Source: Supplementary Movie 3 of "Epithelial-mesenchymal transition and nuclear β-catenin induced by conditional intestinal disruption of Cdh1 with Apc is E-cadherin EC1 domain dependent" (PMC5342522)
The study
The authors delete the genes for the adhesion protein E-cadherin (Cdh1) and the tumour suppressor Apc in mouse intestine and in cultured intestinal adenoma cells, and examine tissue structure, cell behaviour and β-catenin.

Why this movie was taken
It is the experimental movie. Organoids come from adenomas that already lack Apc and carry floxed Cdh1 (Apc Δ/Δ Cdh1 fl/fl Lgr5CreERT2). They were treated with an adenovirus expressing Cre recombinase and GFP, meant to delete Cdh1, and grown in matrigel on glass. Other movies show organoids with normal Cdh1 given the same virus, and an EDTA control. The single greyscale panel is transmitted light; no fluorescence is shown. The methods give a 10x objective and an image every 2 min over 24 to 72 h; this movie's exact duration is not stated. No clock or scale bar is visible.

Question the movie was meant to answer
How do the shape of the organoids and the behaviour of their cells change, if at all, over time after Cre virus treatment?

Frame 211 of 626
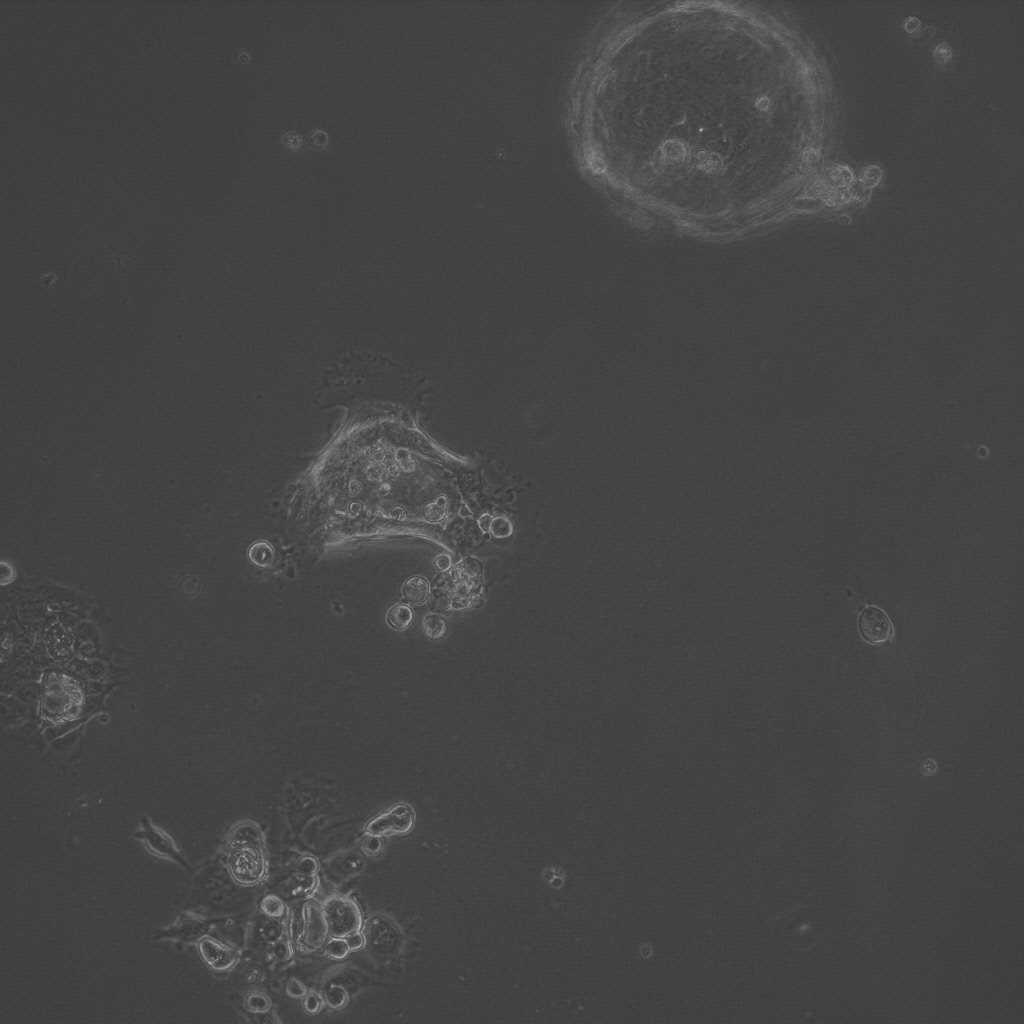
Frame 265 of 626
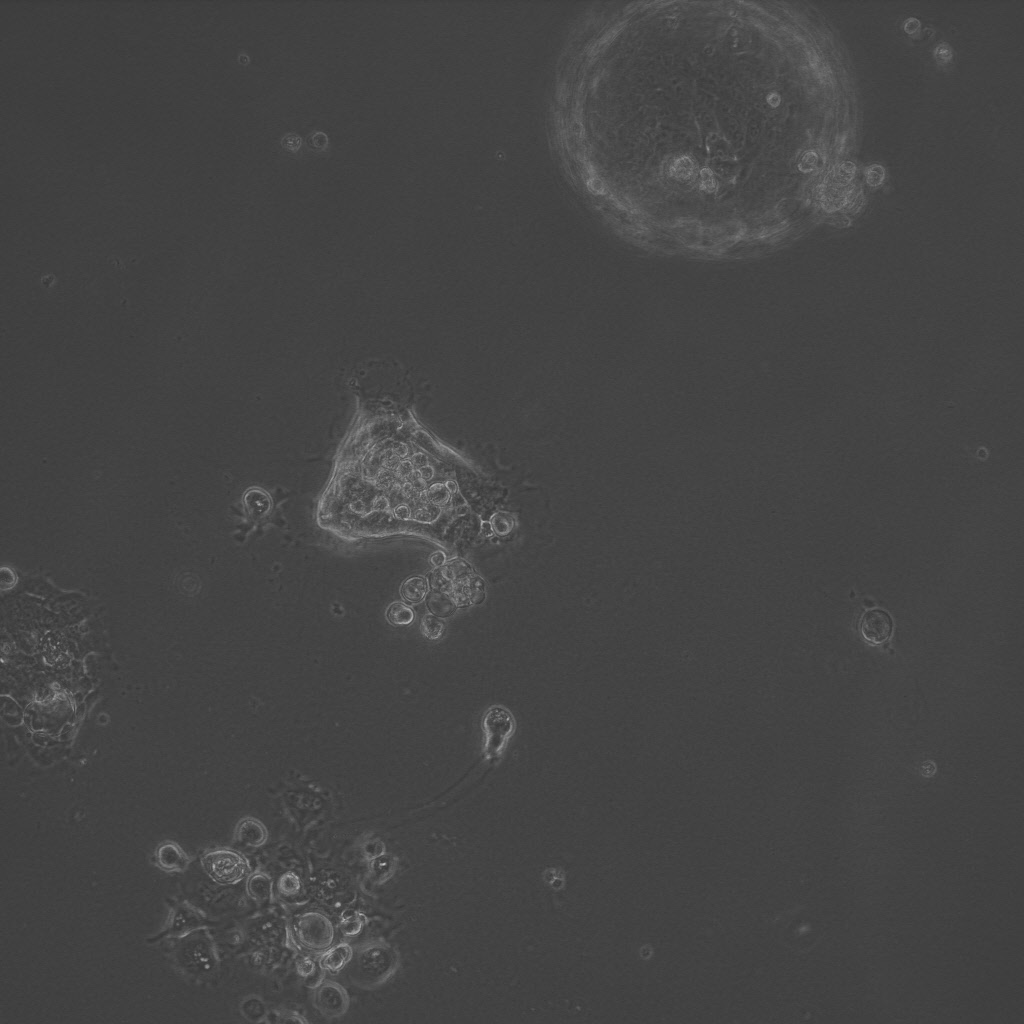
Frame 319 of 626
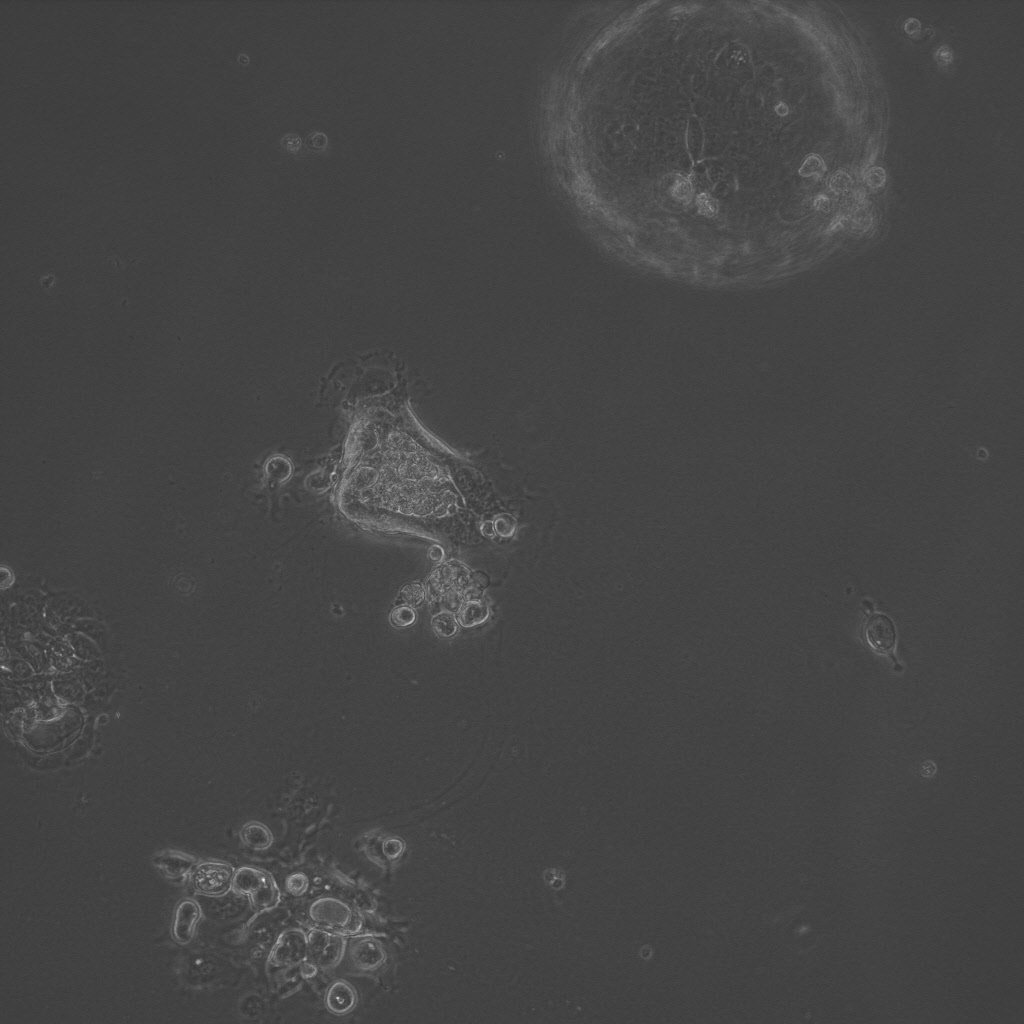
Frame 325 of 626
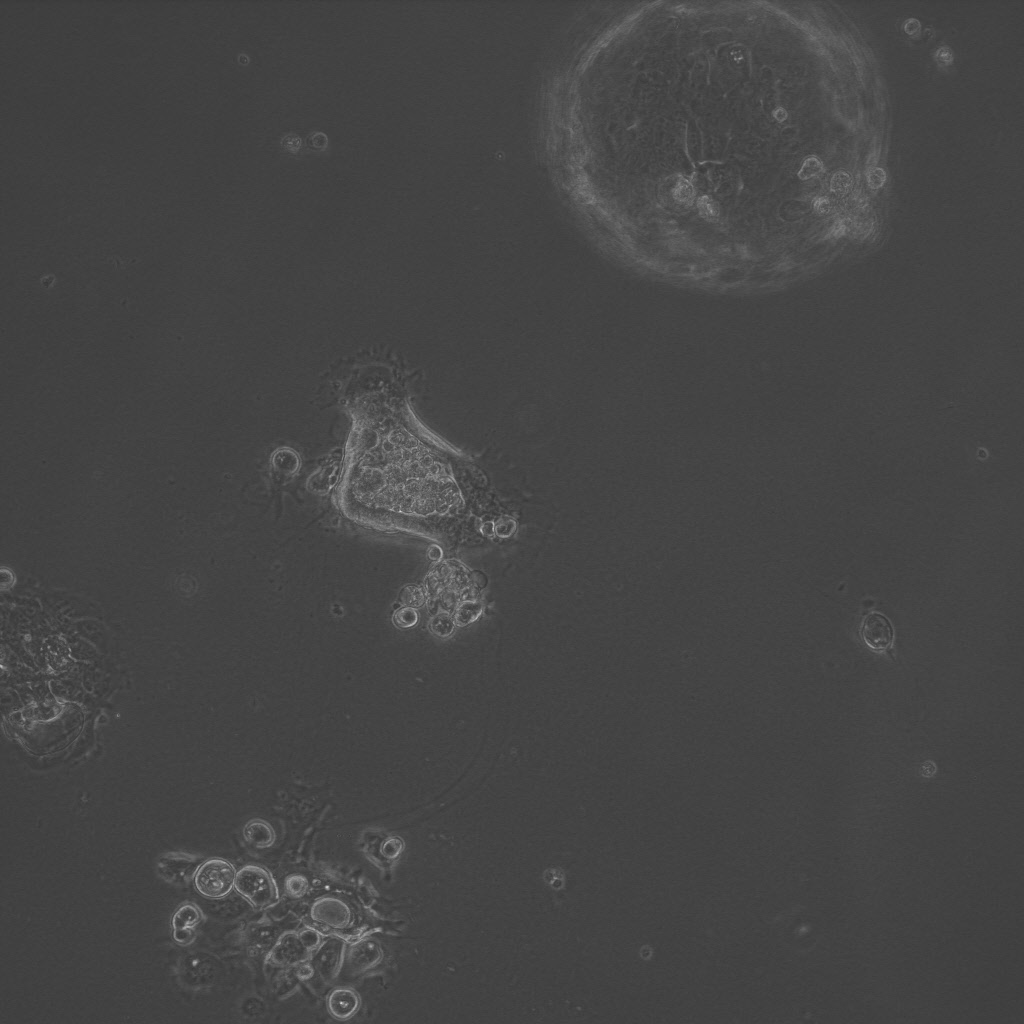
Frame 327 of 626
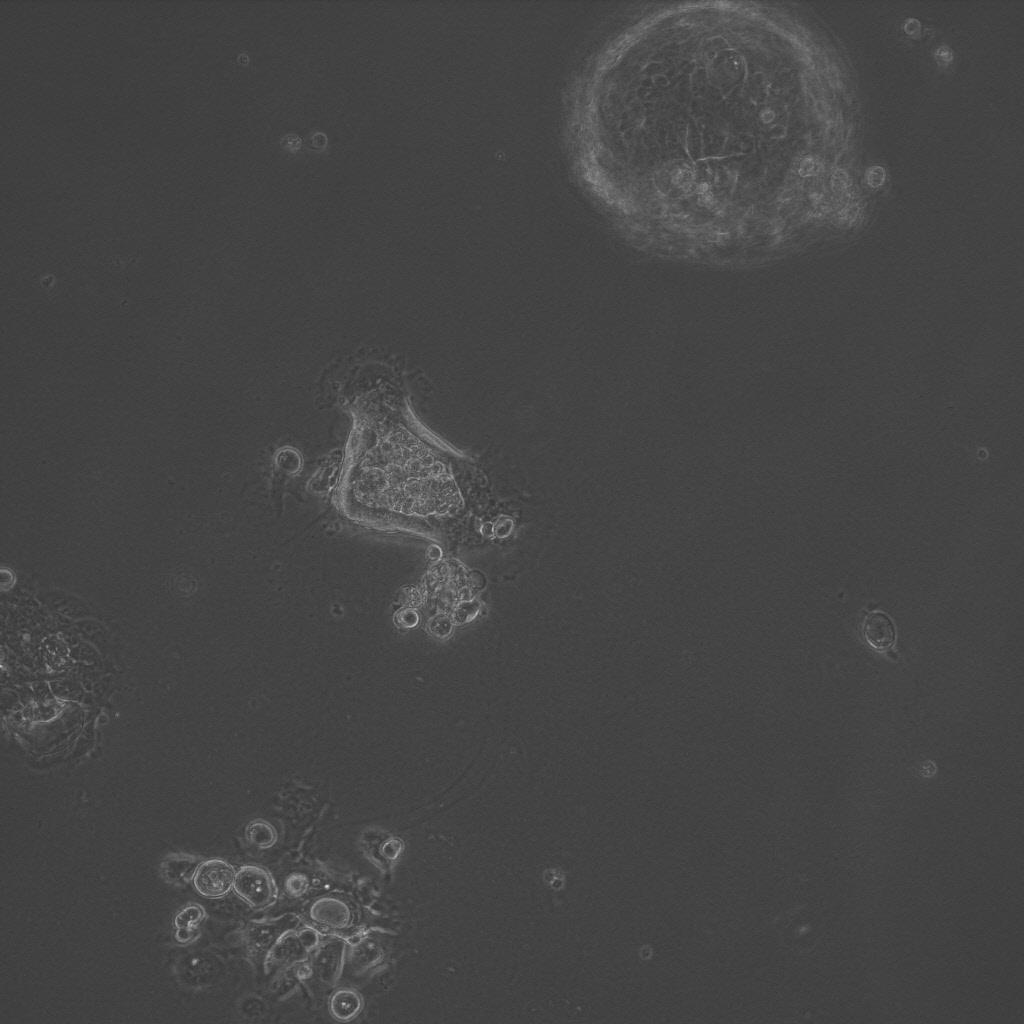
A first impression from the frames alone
Successive swell-and-burst cycles are unequal: the interval shortens, and the third collapse is deeper and recovers late. Seen: sharp collapses occur near frames 173, 327 and 425, so the gaps fall from about 154 to about 98 frames. The cyst is widest before the second burst and smaller again before the third. After the first two it stays round and refills promptly. After the third it keeps shrinking, turns angular and thick-walled, suffers smaller setbacks, and rounds up only near the end. Known: inflation-rupture cycles occur in other organoids, so the cycle itself is not new. Inference: the change between cycles may show fatigue, progressive junction loss as E-cadherin turns over, or weaker secretion. The interest lies in the drift of burst size and healing time, which could serve as a live readout of falling adhesion.

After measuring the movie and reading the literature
Uneven swell-and-collapse cycles also occur in control cysts
One hollow mouse gut-tumour organoid treated with Cre virus swells and collapses three times at uneven intervals and recovers slowly after the third, but all three control organoids also cycle unevenly, so the changing rhythm does not show that adhesion is being lost.

Hollow epithelial cysts fill with fluid, stretch, and sometimes leak and collapse. Does the changing rhythm of this cyst, in a Cre-treated culture, reveal falling adhesion? Two limits come first: it is one cyst with two intervals, and neither leakage, secretion nor E-cadherin was imaged in it. The finding cannot be tested causally from these files.

The cycle is real. The cyst collapses near frames 171, 325 and 423 while the background stays still. The intervals are 154 and 98 frames. The third collapse is not deeper as a collapse: fast drops are 14, 21 and 20% at one threshold and 12, 19 and 18% at another. Afterwards it differs. It shrinks on to about 0.75 of its pre-burst diameter, becomes irregular, and takes about 200 frames to regain 95%, against 54-80 after the first two.

The control movie weighs most. All 3 of its cysts collapse and refill, 10 collapses in all. The top cyst's intervals are 88, 99, 48 and 53 frames, so shortening occurs there too; the big cyst's lengthen, 58 to 138. The big cyst's second collapse drops 26-28%, more than any fast drop in the treated cyst, and the small cyst's second takes 162-167 frames to recover. Within the treated cyst, refill is faster after burst 2 than burst 1, and it finally re-inflates. A steady loss of adhesion does not predict that.

Some measurements go against an ordinary reading. The treated third recovery is the slowest measured. Its irregular outline, 5.0-5.5% of radius, exceeds all 10 control collapses, 1.4-2.9%. Six of those were followed for under 90 frames, so controls may hide slow recoveries. Supplementary Figure S9a shows local E-cadherin loss within an Ad-Cre-positive organoid, so a mosaic cyst with a poorly sealing patch remains possible. I put junction loss at about 10%.

The paper does not report the cycles in the passages searched or in Figures 4-6 and S8-S12. Figure 4a and the text disagree on the control's genotype and virus status, but neither label implies induced Cdh1 deletion.

The nearest known work, PMC7903752, reports irregular, unsynchronised inflation and collapse in pancreas organoids and models them as osmotic influx with rupture. PMC12590526 reports collapse and recovery in ovarian cancer spheroids.

Conclusion: known behaviour, here in Apc-deleted adenoma cysts. The drift in this one cyst is not usable evidence of falling adhesion; its slow, irregular third recovery is a single unexplained event.

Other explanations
1. Progressive junction loss as E-cadherin turns over, or a Cdh1-deleted patch that reseals poorly (about 10%). For: S9a shows an Ad-Cre-positive organoid with a local region of E-cadherin loss, so a mosaic cyst is possible; dispersing cells share the field; the third recovery is late and irregular. Against: refill is faster after burst 2 than burst 1 (0.22 v 0.15% per frame at threshold 1.8, 0.24 v 0.17% at 2.5); the cyst re-inflates by frame 625; control rhythm drifts too. Recombination of this cyst is untested.
2. Weaker secretion (about 5%; may act alongside). For: net refill is only 0.09% per frame after the third minimum. Against: row width rises 284 to 314 px in frames 597-625, so secretion is not permanently lost.
3. Local damage or tethering by the attached cells or lower-left indentation (about 4%; untested).
4. Focus, drift or splice artefact (about 1%): background and still particles do not move at the collapses.
Treated comparison: the central treated organoid showed no collapse like this (largest short-term area drop 12% v 35% in the large cyst by the same type of calculation), but it deforms and its mask includes attached cells, so it is weak evidence and does not replicate the finding.

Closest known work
Nearest, PMC7903752 (opened): mouse pancreas and cholangiocarcinoma organoids inflate then suddenly collapse; 7, 3 and 2 oscillations in three organoids, unsynchronised; model of osmotic influx and rupture. Same: the cycle and its irregularity. Differs: tissue, no Apc or Cdh1 deletion. Left as new: only a measured example in Apc-deleted adenoma cysts, and one slow, irregular recovery.
PMC12590526 (opened): ovarian cancer spheroids with reversible lumen collapse tied to fluid flux and junction state; 0.25 mM EDTA had no discernible effect on cycling. Differs: cell type and perturbation.
PMC5342522 (source, opened).
Not opened, search openings only: PMC12238380, PMC10937908 (CFTR swelling), PMC11999871 (intestinal organoid mechanics), PMC5833359 (Apc cysts).

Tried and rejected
First segmentation gave no output. Area in a check included attached cells and was replaced by circle fits and a mask with those cells removed. 'Third collapse is deeper' rejected for the fast drop. My first comparison set the treated cyst at threshold 1.8 against controls at 2.5; a check repeats both cysts' measures at both thresholds, and the conclusions hold. Automated burst frames in a check were a few frames off, and its split of the third collapse at threshold 2.5 hid the recovery; a check uses frames read from the traces. The big control trace is noisy because its halo touches neighbours. Conversion to hours avoided. No statistical test: one treated cyst.

